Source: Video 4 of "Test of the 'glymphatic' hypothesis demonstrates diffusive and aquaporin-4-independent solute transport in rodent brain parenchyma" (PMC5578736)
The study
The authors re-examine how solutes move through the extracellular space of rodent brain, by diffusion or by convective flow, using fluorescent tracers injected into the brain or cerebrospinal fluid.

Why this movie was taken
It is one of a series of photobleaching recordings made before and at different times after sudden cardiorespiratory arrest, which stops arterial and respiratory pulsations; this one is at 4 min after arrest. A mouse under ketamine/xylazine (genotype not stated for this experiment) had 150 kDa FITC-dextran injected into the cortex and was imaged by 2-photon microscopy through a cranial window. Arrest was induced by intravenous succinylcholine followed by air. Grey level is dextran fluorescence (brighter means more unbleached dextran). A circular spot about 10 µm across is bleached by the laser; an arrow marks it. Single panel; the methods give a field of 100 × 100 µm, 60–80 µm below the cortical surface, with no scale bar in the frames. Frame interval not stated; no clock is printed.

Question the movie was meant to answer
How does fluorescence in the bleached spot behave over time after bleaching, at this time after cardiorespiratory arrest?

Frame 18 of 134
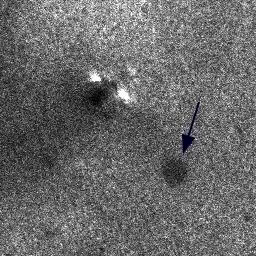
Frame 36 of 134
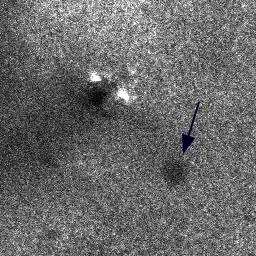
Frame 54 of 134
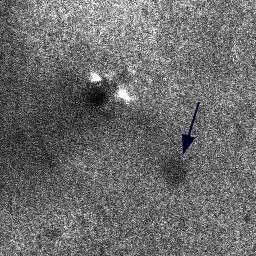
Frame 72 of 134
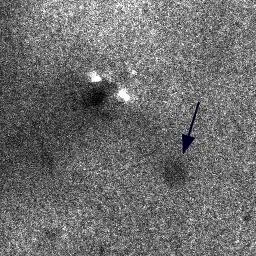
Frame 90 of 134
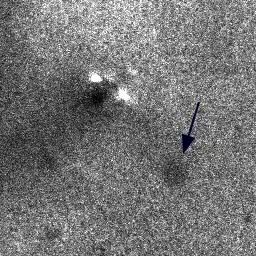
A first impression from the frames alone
Mobile but strongly slowed dextran: the deficit gets shallower and broader together, and nearly all of it stays in the plane. Seen: the disc never disappears. Its core rises from about 56% to about 74% of its surroundings, and its width at half depth grows from about 7.8 to 9.6 µm (earlier measurements, assuming a 100 µm field). Inference: depth times width squared at the end is about 90% of its starting value. Sideways spreading of bleached molecules therefore explains most of the recovery, and wholly immobile dextran or a fixed burn does not. For a Gaussian deficit the broadening gives a diffusion coefficient times elapsed time of only about 3 µm² for the whole recording. This is rough, because the starting profile is closer to a flat-bottomed disc. In the companion recordings, before and immediately after arrest, recovery was almost 90% by a similar frame. If the frame interval is the same, the slowing comes minutes after pulsation stops, which suggests narrowed clefts and not loss of pulsation. Established: cells swell and the extracellular space shrinks after cardiac arrest.

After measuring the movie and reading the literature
Big dextran crawls through swollen brain after arrest
In the one movie taken four minutes after the heart stopped, a bleached spot of large dextran in mouse cortex fills in about 14 times more slowly than in three earlier movies; the spot blurs outward a little and loses about a fifth to a quarter of its total darkness, so sideways spreading alone does not explain it.

The part that failed comes first. The claim that nearly all of the bleached dextran stays in the plane is not supported. The integrated deficit of the spot (1 of 1 at four minutes) falls to 0.73-0.80 of its start, at most about 0.83 if late brightening is additive. A conserved spot drawn into the same frames reads 0.95. Conserved in-plane spreading fits worse than spreading with loss through depth by chi2 42.9, where six drawn conserved spots gave at most 7.8. Sideways spreading and loss contribute about equally to the core's recovery.

The rest of the observation holds. The core rises from about 0.56 to 0.74 of its surroundings and the spot widens by 1.0 µm, beyond all eight fixed-width controls, drift included. Perivascular puncta soften by 1-2 pixels of blur, but about five are needed, so defocus may contribute without explaining the whole. Some dextran is therefore mobile. A fixed burn alone is out; a trapped fraction is not.

Where the missing fifth to quarter went is untested. Loss through depth is my preferred reading: the fitted axial spread, near 2.6 µm, is of the order of the thin bleached disc the authors predict. Depth loss beats a 32% trapped fraction by chi2 10.8, in the direction seen in 6 of 6 drawn depth-loss spots and 0 of 6 drawn trapped spots. A sizeable minority of frame resamples reverse it. A mixture was not fitted.

Slowing itself is firm. Half-time is about 30 s, against about 2 s in 3 of 3 other movies, with a clock read from Fig. 4B; counted in images, it is 51 against 6-7. The paper plots about 24 and 1.7 s, in 3 mice. Its ratio in diffusion coefficients depends on the model.

Cause is inferred from order. Recovery is normal just after arrest in Video 2, and in Video 3 until the field brightens up to 1.9-fold. Only Video 4 is slow. That speaks for swelling and against lost pulsation, but no potential or volume was recorded. Video 3's spot does not show slowed recovery, although the text pairs it with Video 4.

The source already reports, plots and explains the slow recovery. What I did not find there is the profile: a small broadening with partial loss, from one spot. Mouse cortex after arrest shows a tortuosity rise worth 1.7-fold for a small ion; the larger slowing here hints at size-dependent hindrance, but one probe size cannot test it. A longer recording with measured bleach depth and two dextran sizes would.

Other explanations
1. Mobile plus trapped fraction, no depth loss (about 20%; a mixture of both was not fitted and is not excluded). The fit asks for 32% trapped; it beats pure in-plane diffusion by chi2 32.1 but trails depth loss by 10.8; 2 of 6 injected trapped spots imitate retained deficit near 0.8 (0.79, 0.82). Recovery still rising at the end (0.0053 per image).
2. Pure in-plane spreading, deficit conserved (about 4%, the reader's 'nearly all'): largest chance difference 7.8 in 6 injected spots against 42.9. Against my rejection: the weakest frame resample differs by only 1.7, and additive late brightening would raise retention to about 0.83.
3. Fixed burn or reversible dark-state recovery alone (about 3%): does not broaden. As a contributor to the loss about 15%.
4. Defocus, drift or compression making all of the broadening (about 5%): 1-2 px blur seen, about 5 px needed; drift at most 0.8 px. Contributor: possible.
5. Different frame interval creating the slowing (about 1%): the paper's own time axis shows it.
6. Loss of pulsation itself (about 3%): Videos 2 and 3 are fast after arrest.

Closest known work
Nearest: PMC5578736 (source, opened): same recording, same slowing, same swelling explanation. Left over: the radial profile (broadening plus 20-27% loss of deficit) of one spot, a refinement.
PMC3702576 (opened): mouse cortex in vivo after cardiac arrest, TMA; volume fraction 0.204 to 0.101, tortuosity 1.596 to 2.073 at the 30th minute, a 1.7-fold fall in diffusion. Same cause and direction; differs in probe size (74 Da), time, method, no spot profile.
PMC6594042 (opened): endfoot volume in spreading depression; no extracellular dextran bleaching.
PMC8536653 (not opened, abstract opening): neurons and astrocytes swell when flow is lost.
Binder et al. 2004 and Zoremba et al. 2008: cited by the source, not found in the searches, not read; I cannot say whether they hold the dextran result.

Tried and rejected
Movie-specific arrow mask may have removed spot pixels; replaced by a common mask. Gaussian depth overestimates the flat early disc (0.60 fitted, 0.50 in the centre), so disc profiles were added. Late widths in Videos 1-3 have errors up to 20 µm and were dropped. First chi2 values assumed independent pixels; recalibrated with injected spots and frame resampling (an earlier attempt, a check, returned nothing). Equal time per image gives equal or slightly larger residuals than the Fig. 4B clock (0.0168 vs 0.0142 in Video 1, equal at 0.0167 in Video 3), so the movies support that clock only weakly; published half-times support it more. Fig. 4A panel is a crop: about 0.41 µm per pixel, consistent with a 100 µm field. Pure-loss comparison of pre- and post-arrest deficit was inconclusive: at matched fading Videos 1-3 retain about 0.6-0.9.

